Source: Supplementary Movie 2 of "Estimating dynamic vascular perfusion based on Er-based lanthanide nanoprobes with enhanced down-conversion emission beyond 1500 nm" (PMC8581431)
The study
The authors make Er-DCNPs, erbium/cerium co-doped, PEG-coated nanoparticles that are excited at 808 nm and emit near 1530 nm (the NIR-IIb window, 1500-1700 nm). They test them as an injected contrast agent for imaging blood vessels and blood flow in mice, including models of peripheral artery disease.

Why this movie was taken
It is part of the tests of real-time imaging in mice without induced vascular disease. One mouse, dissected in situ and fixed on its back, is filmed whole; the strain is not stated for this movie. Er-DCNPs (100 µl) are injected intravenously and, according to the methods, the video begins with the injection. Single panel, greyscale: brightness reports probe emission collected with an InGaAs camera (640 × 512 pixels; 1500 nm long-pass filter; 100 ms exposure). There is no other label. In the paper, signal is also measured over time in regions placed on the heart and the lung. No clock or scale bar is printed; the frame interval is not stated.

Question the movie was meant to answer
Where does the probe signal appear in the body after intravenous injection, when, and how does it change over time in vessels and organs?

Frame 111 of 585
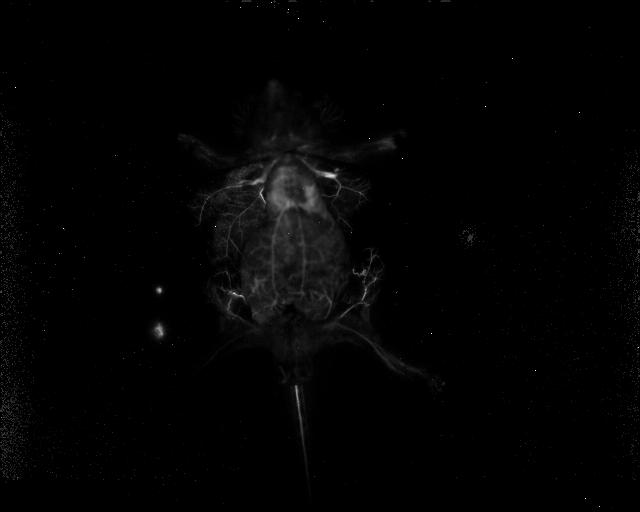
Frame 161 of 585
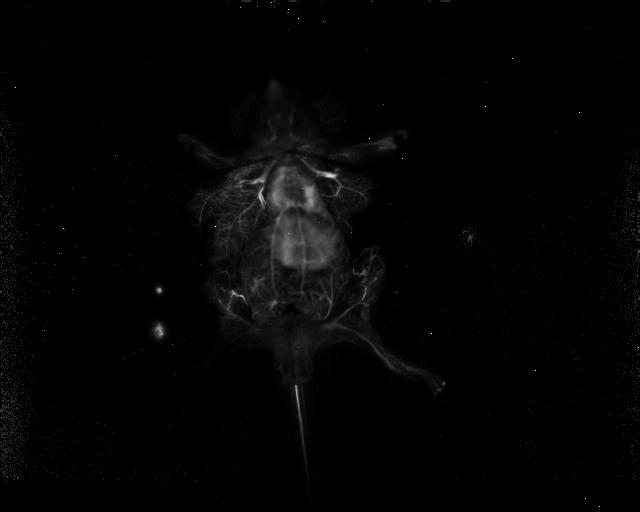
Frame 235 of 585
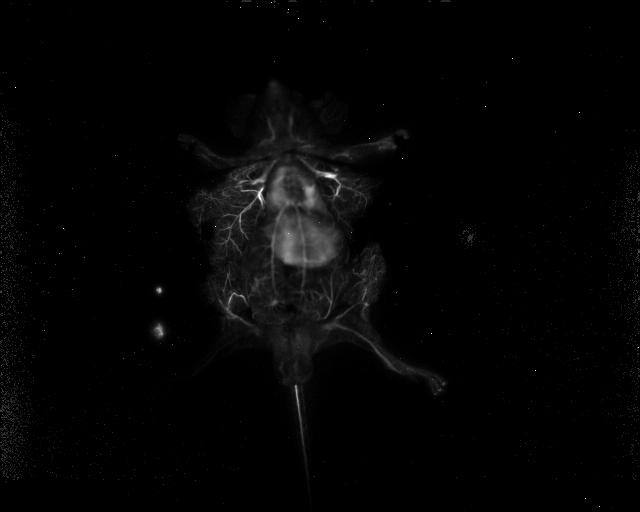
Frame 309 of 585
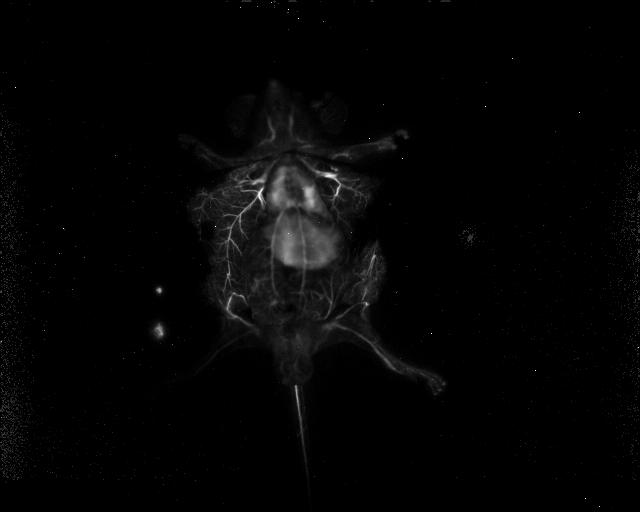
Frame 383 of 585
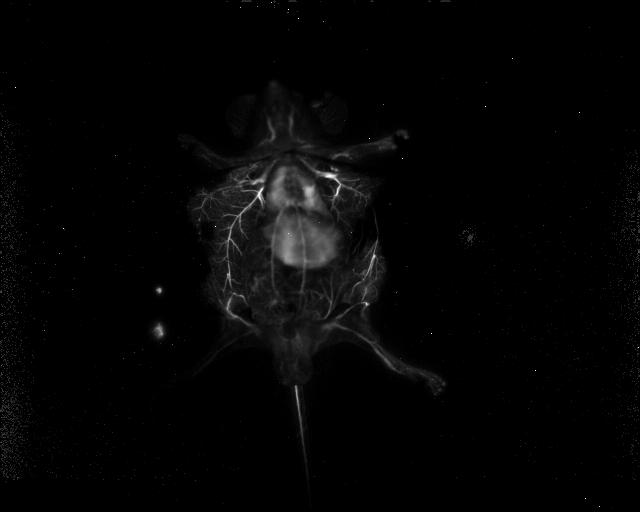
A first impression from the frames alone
The two flank skin routes fill in opposite directions. Seen: on the faster flank the late tree starts at the armpit (about frame 111) and lengthens tailward until it nearly meets the groin vessel by frame 309. On the other flank a segment near the groin brightens first (about 269-309). A thin line then extends headward from it along the curved skin edge and meets the armpit vessels by about frame 457. The notes describe each side but do not set the directions against each other. Known: skin is supplied and drained by neighbouring territories (lateral thoracic and superficial epigastric) joined by small-calibre linking vessels, and raising a flap cuts the deep perforators. Inference: on the slow side a visible front is probably moving with the blood across such a link, from groin to armpit territory. On the fast side the tailward lengthening is more likely tributaries lighting in order of capillary transit time, with blood still running to the armpit. The dissection may therefore have made one flap dependent on flow between territories. If so, direction of filling would reveal how a flap is perfused as well as how fast.

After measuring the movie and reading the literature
Both flank skin veins fill toward the armpit
In one dissected mouse the connecting skin vessel on each flank (2 of 2) filled with tracer from the groin side toward the armpit, about 110 frames later on one flank than on the other, so the two flanks do not fill in opposite directions as first thought.

After the tracer is injected, the spread flank skin fills twice. An early pass, frames 15-40, runs outward along thin trees from armpit and groin and then fades. This behaves like arteries, and the timing method used below recovers its tailward front on the left flank cleanly (rho 0.99). A much later pass builds thicker converging trees that join the bright armpit vessel. This is the pass the first reader described; timing and shape suggest veins, but no Doppler exists to prove it.

The claim was that the two flanks fill in opposite directions. For the right flank the reader was correct: a thread extends headward from a groin-side segment, half-rise about frame 336 to 457 (rho -0.96), in each third of its length, and a second thread does the same. For the left flank the stills misled. The armpit tree lights in steps tailward, but not as one front. A separate forked segment near the groin brightens from frame 215-235, and the gap closes from that end, headward, about frame 255 to 322 (rho -0.98). So 2 of 2 flanks in this one mouse have a headward link. The right flank also has a tailward-lighting part below its junction. What differs is timing: the right link is about 110 frames later.

Some measurements limit this. The left front covers only about 30 pixels; the trunk just above has no order (rho -0.06), and the uppermost trunk shows no distinct second rise, so onward passage of link blood to the left armpit is not shown. At low thresholds part of the right link looks almost simultaneous.

The simplest explanation is ordinary drainage of flank skin toward the armpit by the epigastric-lateral thoracic vein. The reader's groin-to-armpit front on the slow side is supported; blood running to the armpit on the fast side fits but is inferred. Dependence of one flap on its neighbour's territory cannot be tested here. A lymph vessel follows a similar route in Movie 3, but after node injection and within eight frames.

The paper describes only large-to-small filling. Its Fig S13 magnifies this very right link and gives a velocity 'from a to b', about 1.01 mm/s, a being at the armpit end. The stretch between those points fills the other way, although a itself lies on armpit vessel lit earlier, so the label may only name endpoints. Seven searches found neighbouring work but no two-sided arrival map.

Overall: a real filling front, with a contrast of time, not direction. Interest is low.

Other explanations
1. Opposite filling directions of the two links (first reader's headline): about 5%. Against: both headward.
2. Armpit-to-groin flow in the right link, as Fig S13 'from a to b' would suggest if a is upstream: about 4%. Against: the dark stretch fills from its groin end in every third. For: the fork where 'a' appears to sit already carries about 22 grey levels from the armpit tree by frame 200, while b reads 0 until 300; that level stays flat while the link fills, so it is not a travelling front.
3. Lymph vessel: about 3%. Movie 3 lights a similar route, but after direct node injection and within 8 frames; here an IV tracer slowly lights a branched tree.
4. Threshold, drift or diffuse-brightening artefact: about 3%. Against: background subtraction, odd/even frames, thresholds, arterial control. For: low-threshold near-simultaneity over part of the right link.
5. Left link blood meeting armpit-side blood at a watershed near y 244 and not passing on: about 15%; the latest half-rise is there and the upper trunk test did not settle it.
6. Drainage re-routed by dissection: up to 25%, as a modifier of the best explanation and not exclusive of it; untestable here.

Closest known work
Nearest: PMC8581431 Fig S13 (opened): same vessel and a front speed. Left as new: the second flank, the headward order on both, and the side lag.
PMC3827173 (opened, passages): rabbit abdominal flap keeping the thoracoepigastric artery and vein; same vessel family, no filling order in passages read.
PMC10355992 (opened, passages): ICG video of retrograde venous supply to lymph-node flaps in rats; surgically altered direction, different preparation.
PMC11146014 (opened, passages): mouse back-flap ICG angiography with angiosomes; other territory, no vein-front direction in passages read.
PMC5897414 (opened, no match for the vein terms; abstract: inguinal-to-axillary lymph route), PMC3673341 and PMC7668592 (search results only).
Seven searches found no open paper with arrival times along both mouse flank veins.

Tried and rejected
A single-slope fit over the whole left route (rho 0.37-0.45, tailward) was rejected because it mixes a stepwise armpit part with the opposite link front. Raw 25% onset on the left link was rejected for leftover signal. My first reading that point b lights well before point a used hand-placed coordinates; with landmark-scaled positions a sits on already lit armpit vessel, so only the order between the points is kept. Whole second-thread fit (rho -0.44 to -0.57) was contaminated at the fork; refitted below it. Heart and lung spectra did not fix the frame interval. No calibrated speed: no scale bar.

